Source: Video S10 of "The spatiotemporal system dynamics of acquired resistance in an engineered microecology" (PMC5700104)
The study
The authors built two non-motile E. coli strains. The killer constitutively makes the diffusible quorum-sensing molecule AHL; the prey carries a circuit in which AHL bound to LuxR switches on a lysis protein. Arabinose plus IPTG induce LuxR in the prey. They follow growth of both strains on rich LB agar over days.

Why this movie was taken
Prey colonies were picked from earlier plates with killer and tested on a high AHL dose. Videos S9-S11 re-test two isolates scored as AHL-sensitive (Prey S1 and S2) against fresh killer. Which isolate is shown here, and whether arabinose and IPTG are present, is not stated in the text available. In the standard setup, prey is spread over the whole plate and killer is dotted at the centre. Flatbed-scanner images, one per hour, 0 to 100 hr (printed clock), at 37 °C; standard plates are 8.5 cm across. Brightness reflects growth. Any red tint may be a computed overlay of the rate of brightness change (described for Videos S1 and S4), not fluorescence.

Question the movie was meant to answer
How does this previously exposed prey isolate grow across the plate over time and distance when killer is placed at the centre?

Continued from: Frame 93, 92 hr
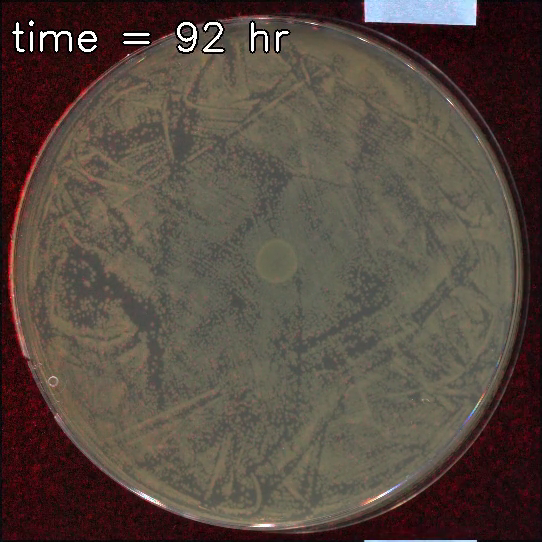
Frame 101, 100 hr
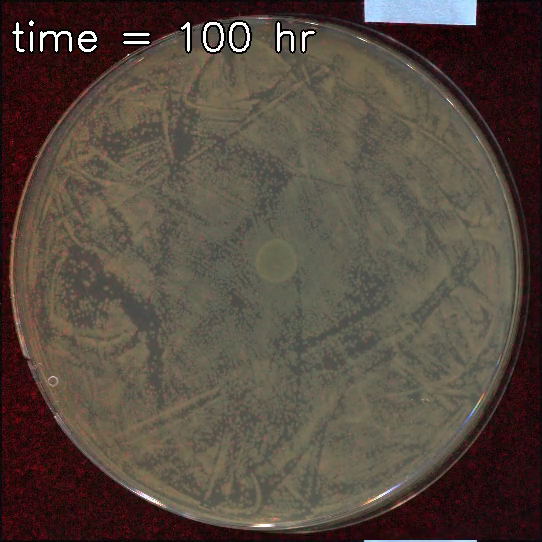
Both strains end the movie in stationary phase, with prey and killer still in contact. From 92 to 100 hr the colonies in the gaps keep their size and positions. Their tint comes and goes with the flare along the dish wall, so it more likely reflects a slight plate shift than growth. The killer spot neither widens nor brightens further, and its paler rim blends back into the interior, so that contrast was probably not lasting edge growth.

Over the whole run, this isolate filled in right up to the killer, and most of its net growth ended by about 35-38 hr, probably through nutrient exhaustion. The killer's influence was real but temporary: prey within a few millimetres lagged until about 16 hr, caught up in the halo, and then slowed before the rest of the plate. It left no thinned zone around the spot. Sensitivity to a high AHL dose therefore did not become visible exclusion here. The prey may have outgrown a slowly rising AHL dose, responded weakly or lacked induction; knowing the inducers and a matched plate of this isolate without killer would help separate these.

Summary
Two non-motile E. coli strains share this agar. The killer releases AHL, which diffuses outward and, with LuxR, should switch on lysis in prey. Because cells stay where they land, distance from the killer sets AHL dose and arrival time, while local density sets competition for nutrients.

The killer spot emerged by 6 hr and prey by 9 hr. Prey filled in right up to the killer, but from about 12 to 16 hr prey within a few millimetres grew more slowly than equally dense prey farther out, by about half at most. It then caught up: a halo of extra growth spread 4-5 mm from the killer between about 17 and 21 hr and faded by 25 hr. From 26 to 31 hr growth shut down from the centre outward, and net growth had nearly ended by 35-38 hr, probably through nutrient exhaustion.

The prey then stayed in stationary phase to 100 hr. The lawn never dimmed, prey still touched the killer, and the killer spot, about 7.5 mm across since 15 hr, did not widen further, although it slowly brightened between about 60 and 84 hr.

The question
This isolate grows across the whole plate, including against the killer, with most growth finished by about 35-38 hr. Its gaps lie at many distances from the killer, so they probably reflect uneven seeding. Distance matters for timing: the early lag and later halo within about 5 mm, and a shutdown at about 27 hr near the killer but 31 hr near the rim. It hardly matters for final yield: the lawn 1 cm out is 5-10% less bright than the outer average, and prey touching the killer is at least as bright as that average.

The movie answers this well for growth over time and distance, and shows no exclusion zone. The companion re-tests differ: a narrow ring of suppressed prey surrounds the killer in Video S9 and a wide one in Video S11. Why this plate lacks one cannot be told, because the isolate and inducers are not stated. A prey-only plate in the study (Video S5) also slows from the centre outward, over about 2 hr, so the central shutdown alone does not show AHL action.

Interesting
1. Prey beside the killer lags, then outgrows the rest as a halo that moves outward around a spot that does not widen. I am confident that both phases are changes in net growth. The cause is open: competition with the killer that leaves nutrients behind, or mild lysis followed by regrowth. A killer unable to make AHL, plus a live/dead stain on prey sampled across this zone, would test this.

2. No wave of dimming crosses this lawn. In Video S9 and the standard plate (Video S4), dimming rings spread outward between about 40 and 65 hr; the same measure finds essentially none here. Late lysis is therefore unlikely to be large, though dead cells that stay intact would be missed. Repeat plates with and without inducers, counting viable prey against distance, would settle it.

3. The killer stops thickening near 26 hr here, whereas in Videos S9 and S11, where prey is held away from it, it keeps thickening well beyond 44 hr. Prey crowding its edge probably starves it, so failed killing may also cost the killer. I am moderately sure; varying the prey seeding density around the dot would test it.

4. Small colonies in the gaps enlarge until about 35 hr and then stop beside bare agar for over 60 hours. Nutrients drained by the surrounding lawn, or accumulated waste, probably limit them. Adding fresh LB locally, or replating cells from these colonies, would distinguish starvation from death.

